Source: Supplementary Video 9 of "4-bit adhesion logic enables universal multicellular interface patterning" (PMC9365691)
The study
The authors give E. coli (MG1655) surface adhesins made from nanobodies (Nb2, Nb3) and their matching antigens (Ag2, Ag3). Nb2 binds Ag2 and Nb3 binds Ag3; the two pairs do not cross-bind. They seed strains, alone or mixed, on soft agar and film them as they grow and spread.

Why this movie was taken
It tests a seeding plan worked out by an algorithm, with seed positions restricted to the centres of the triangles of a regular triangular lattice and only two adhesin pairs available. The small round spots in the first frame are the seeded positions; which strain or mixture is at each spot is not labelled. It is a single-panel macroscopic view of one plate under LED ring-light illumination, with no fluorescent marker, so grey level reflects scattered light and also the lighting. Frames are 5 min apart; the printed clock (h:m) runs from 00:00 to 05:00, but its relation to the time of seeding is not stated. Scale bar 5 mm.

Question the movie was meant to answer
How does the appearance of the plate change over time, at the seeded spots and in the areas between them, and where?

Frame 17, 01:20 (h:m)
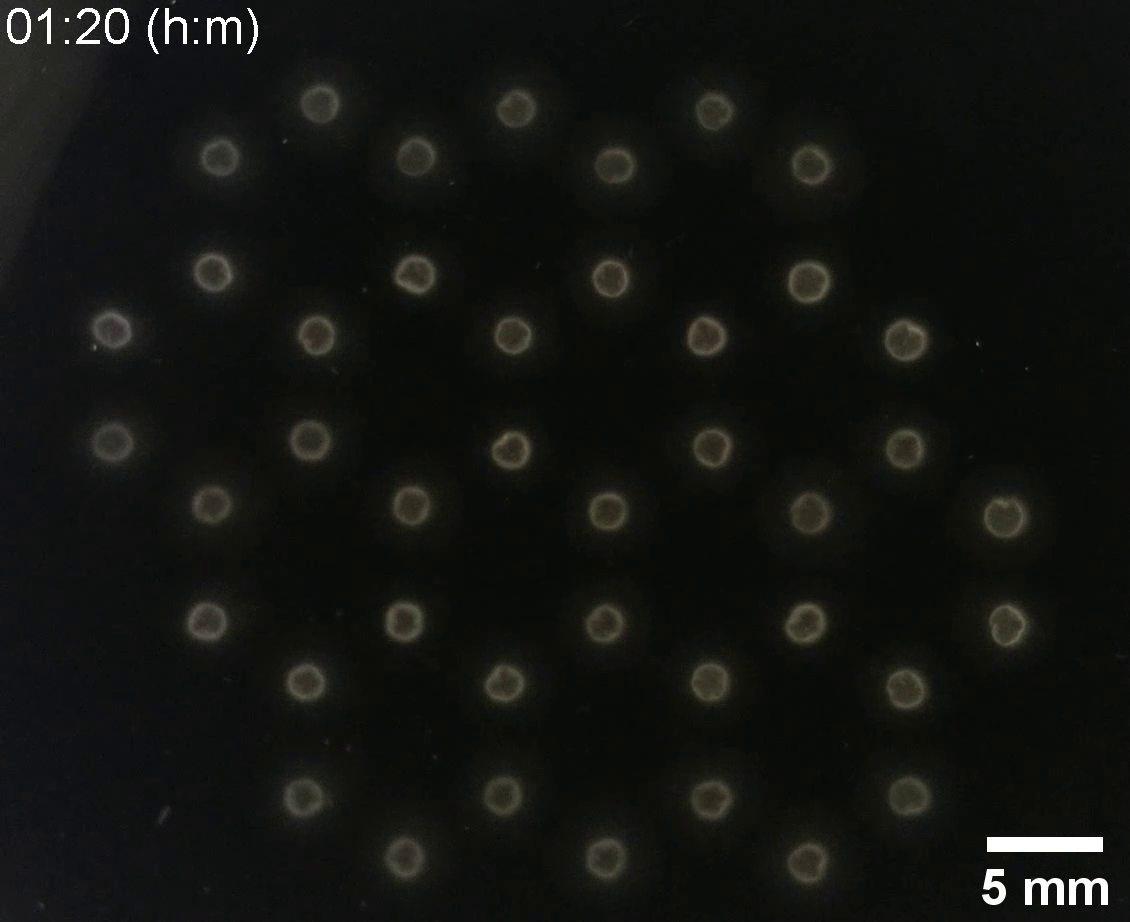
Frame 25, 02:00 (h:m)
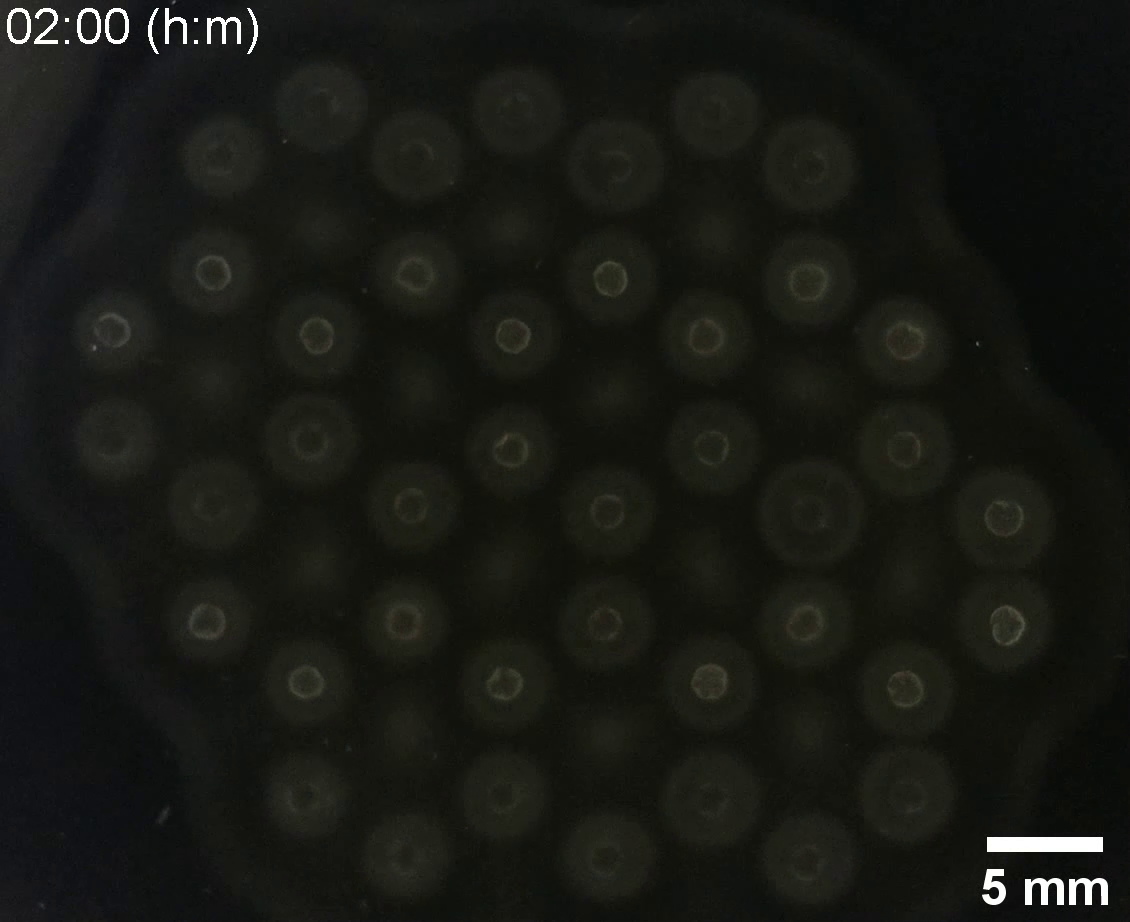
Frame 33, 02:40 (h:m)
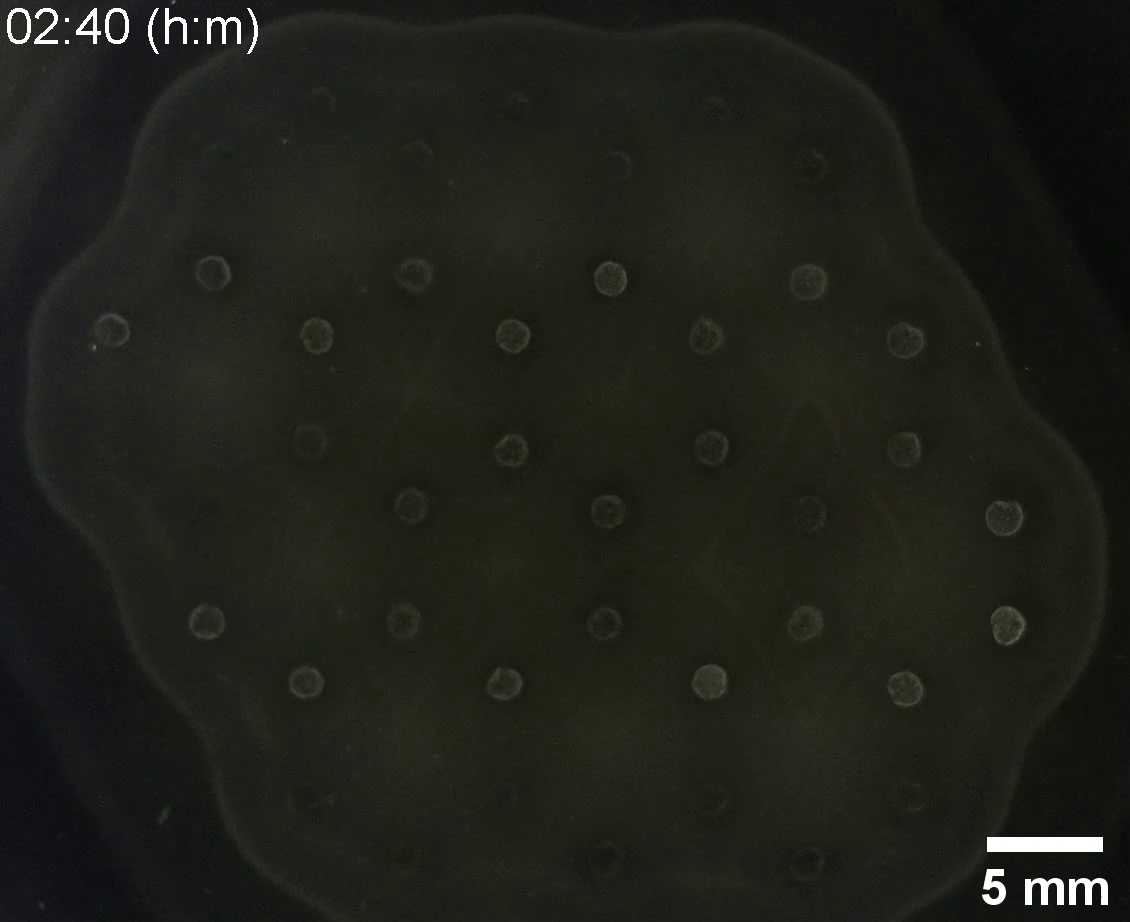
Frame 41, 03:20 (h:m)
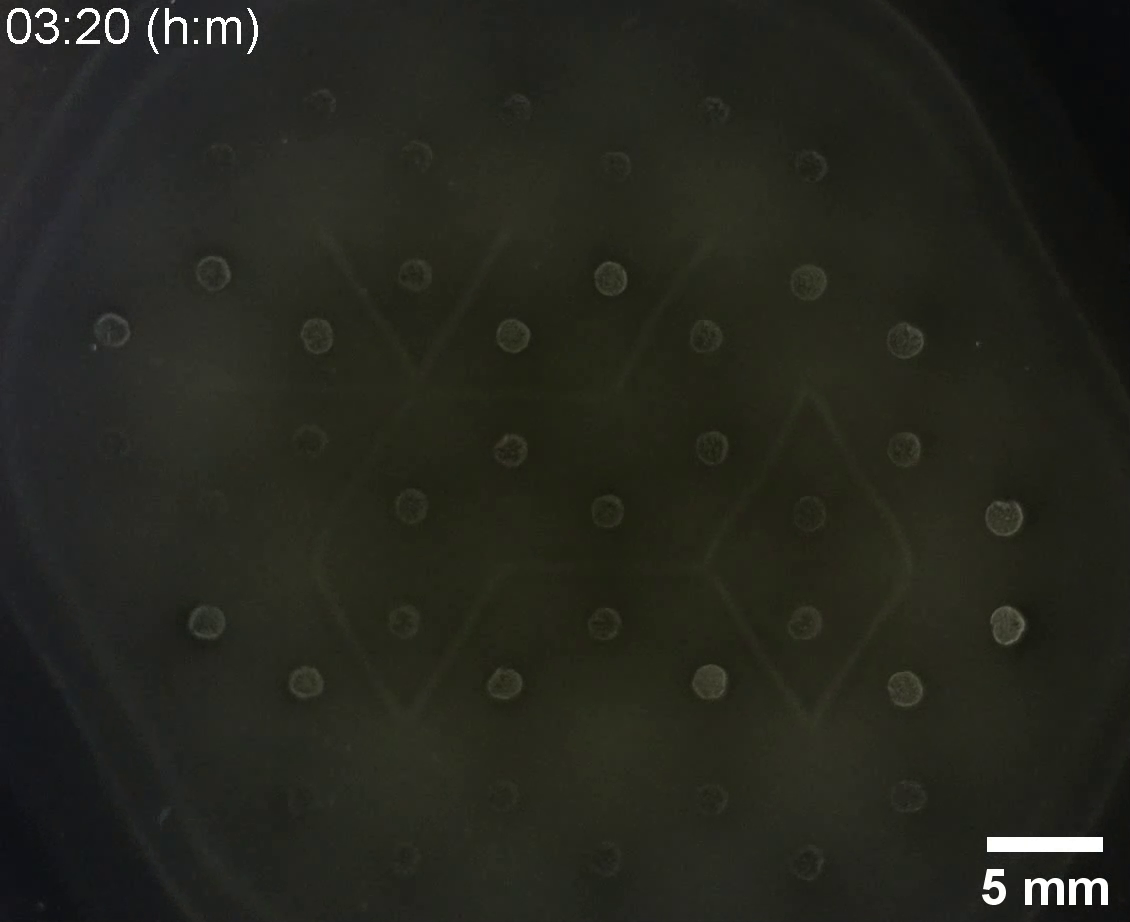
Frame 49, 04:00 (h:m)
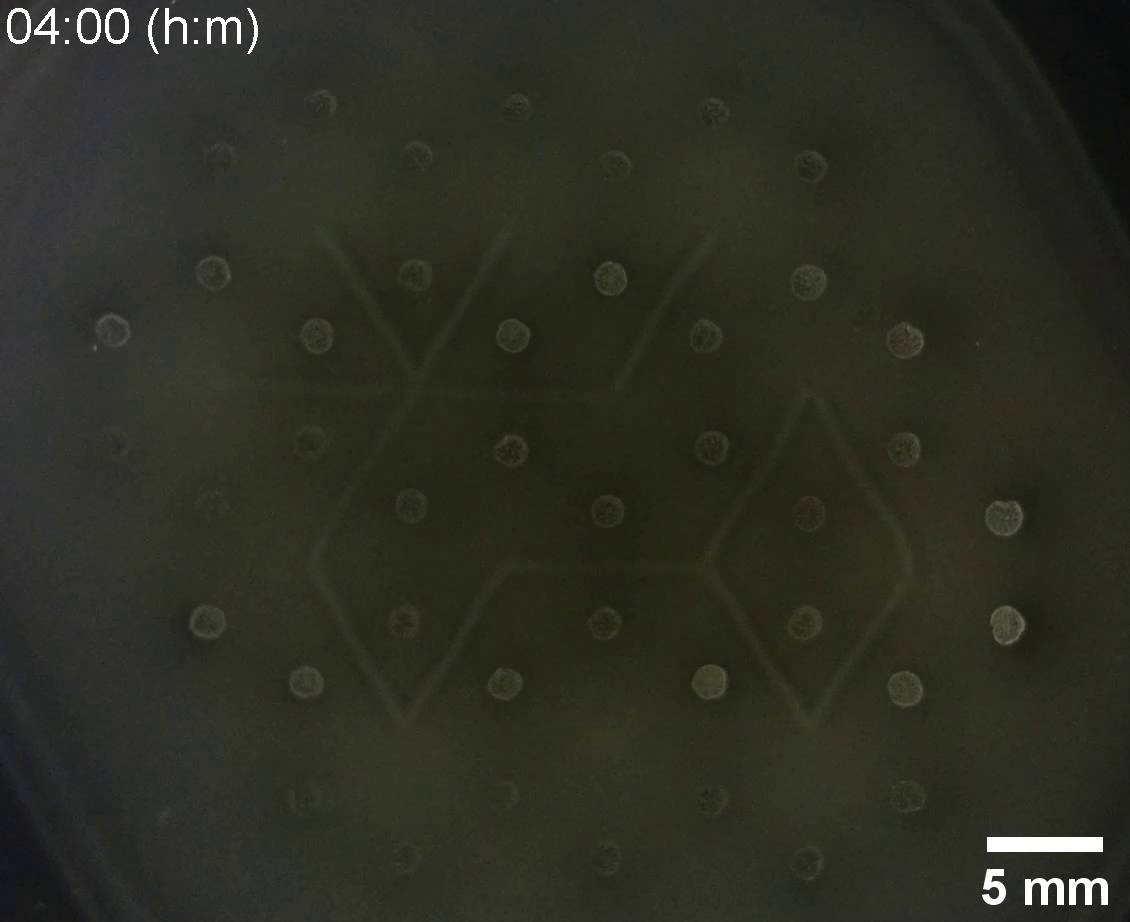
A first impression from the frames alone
Every boundary seems to separate a seed that kept more cells from one that kept fewer, so seed retention may predict where lines form. Seen: the seeds inside the upper V, above the lower V tip and inside the rhombus are dimmer than their partners across the lines. The pairs across the third upper arm and the horizontal links also look unequal, though some only slightly. Part of this ranking is visible before lines exist, as wider halos at 01:20 and emptier cores at 02:00 to 02:15. The contrast is not sufficient, because compact seeds next to the nearly empty bottom row form no line. Inference: surface identity, for example nanobody versus antigen or single strain versus mixture, may change how readily cells leave the inoculum, so retention could be an unlabelled readout of identity. Different inoculum densities could produce the same ranking. I judged brightness by eye.

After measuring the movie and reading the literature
Seed fading tracks strain, not where lines form
On this one plate, how much a seeded spot fades largely tells which bacterial culture was placed there, but a difference in fading between neighbouring spots does not predict whether a visible line forms between them.

What failed comes first. The strain order of fading did not repeat in either of two other movies, and cause cannot be tested here, because strain and culture are probably inseparable on one plate.

The first reader saw that seeds on the two sides of each line differ in how many cells they keep, and suggested that retention might predict lines and report identity. The two halves come apart.

Of 55 neighbour contacts, 13 carry a line. At 02:40 the seeds differ at 13 of 13. That is not special: the 42 line-free contacts differ as much (mean 5.6 against 5.4), and permutation finds no excess at seven readouts or with four other measures. The largest contrasts, Ag2 beside null, have no line; seeds 22 and 33 have a line and were almost equal at 02:15. Complementarity does the work: all 13 complementary contacts on the printed map have a line and none of 36 others does (Figs. 4e and S8d). The early ranking also fails for the main pairs: at 01:20 Nb2 was the brighter partner in 7 of 7 lines, though only 4 of 7 with a small inner disc, and the dimmer in 7 of 7 by 02:15.

The second half does better. At 02:15 Ag2, Nb2, Nb3 and null spots do not overlap in brightness, and null spots emptied about 10 min before Ag2. Four frames, chosen after seeing the curves, name 32 of 32 spots, against at most 17 under permutation. Other discs or backgrounds give 20 to 32, so this is a strong grouping with a measure-dependent score. Seeds 3 and 5, printed null, are bright: either the plate departs from the map or the readout fails there.

Simple density fits poorly, since the paper shows denser seeds start earlier (S13), while here brighter starters left later. Culture state remains as good an account as adhesin identity. In Video 2 identity adds a little at two of six times, with Ag3 dim but Nb2 rather than Ag2 brightest, in partly saturated images. Video 1 probably also has Nb2 brighter, and its same-strain pair is itself unequal. In Fig. 4k Ag3 spots are bright by eye.

The nearest paper is the source itself, which gives the map and the growth rates. What is left is a one-plate grouping of spot fading by strain. The deciding test is each strain alone, from several cultures at matched viable density.

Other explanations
1. Retention contrast predicts or drives lines. Against: permutation p=0.14 to 0.99, large line-free contrasts, and complementarity alone gives 13 of 13 and 0 of 36. 3%.
2. Line formation changes the seeds. Against: strain groups already differ at 01:20, before lines; the dimmest seeds, null, have no lines. The later Ag2/Nb2 reversal (about 02:00) also precedes the first visible lines, about 02:40. 4%.
3. Inoculum density or culture state. For: null seeds start slightly dimmer than Ag2/Nb2 seeds in frame 2 (p=0.008), and the strain order changes between plates. Against density alone: the paper's dilution result (S13) makes denser seeds leave EARLIER, whereas brighter starters left later; Ag2 and Nb2 start equal (p=0.45) and then diverge. Density alone 10%; culture state more broadly about 50%.
4. Lighting gradient or edge effect. Position alone R2 0.37 to 0.50; identity survives a quadratic position fit. But without local background subtraction naming drops to 25 of 32, so lighting matters. As main cause 5%.
5. Adhesin expression delays departure relative to null. For: null empties early here and is numerically fastest in S14. Against: the single Ag3 seed fades as early as null. About 25%.

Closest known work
Nearest, opened: PMC9365691 (the source). Same plate and strains; gives the map, strain growth, delay and expansion. Left as new: only the measurement that spot fading groups by strain on this plate. PMC10269875 (opened, keyword passages): same Nb2/Ag2 and Nb3/Ag3 intimin adhesins in E. coli K-12; transcriptomes of aggregates, with motility-repressing genes raised; it does not address departure of a single strain from an inoculum. Seen as abstracts only: PMC10978900 (boundaries between E. coli swimming colonies by inhibition, a different mechanism), PMC5072838 and PMC8652233 (growth/motility trade-offs), PMC6959979 (motile/non-motile mixtures). Six searches found no measurement of strain-dependent inoculum retention with synthetic adhesins; that is a small search.

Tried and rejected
Contrast as predictor of lines: no excess at seven readouts or with four other measures. Edge or lighting as sole cause: position model and perimeter comparison. Robustness of naming: 32, 32, 30, 25 and 20 of 32 depending on disc and background; single frames 11 of 32 (frame 2), 28 of 32 (01:20), 29 of 32 (02:15), 20 of 32 (05:00). The inner 10 px disc weakens both the naming and the 01:20 Ag2/Nb2 reversal. Transfer to Video 2, Fig. 1d registered on 95 of 116 detected spots with no conflicts: identity adds to position at frames 42 and 50 (p<0.001, 0.006; Ag3 dimmest, Nb2 brightest) but not reliably at 34, 38, 60 or 70 (p=0.44, 0.08, 0.13, 0.20), with 27 to 50% saturated pixels. Video 1: upper pair 229 vs 156 at frame 80; if left is Nb2 as in Fig. 1b, opposite to this plate. The lower pair, same strain by the legend, also differs (171 vs 143), so a pair can be unequal without a strain difference.

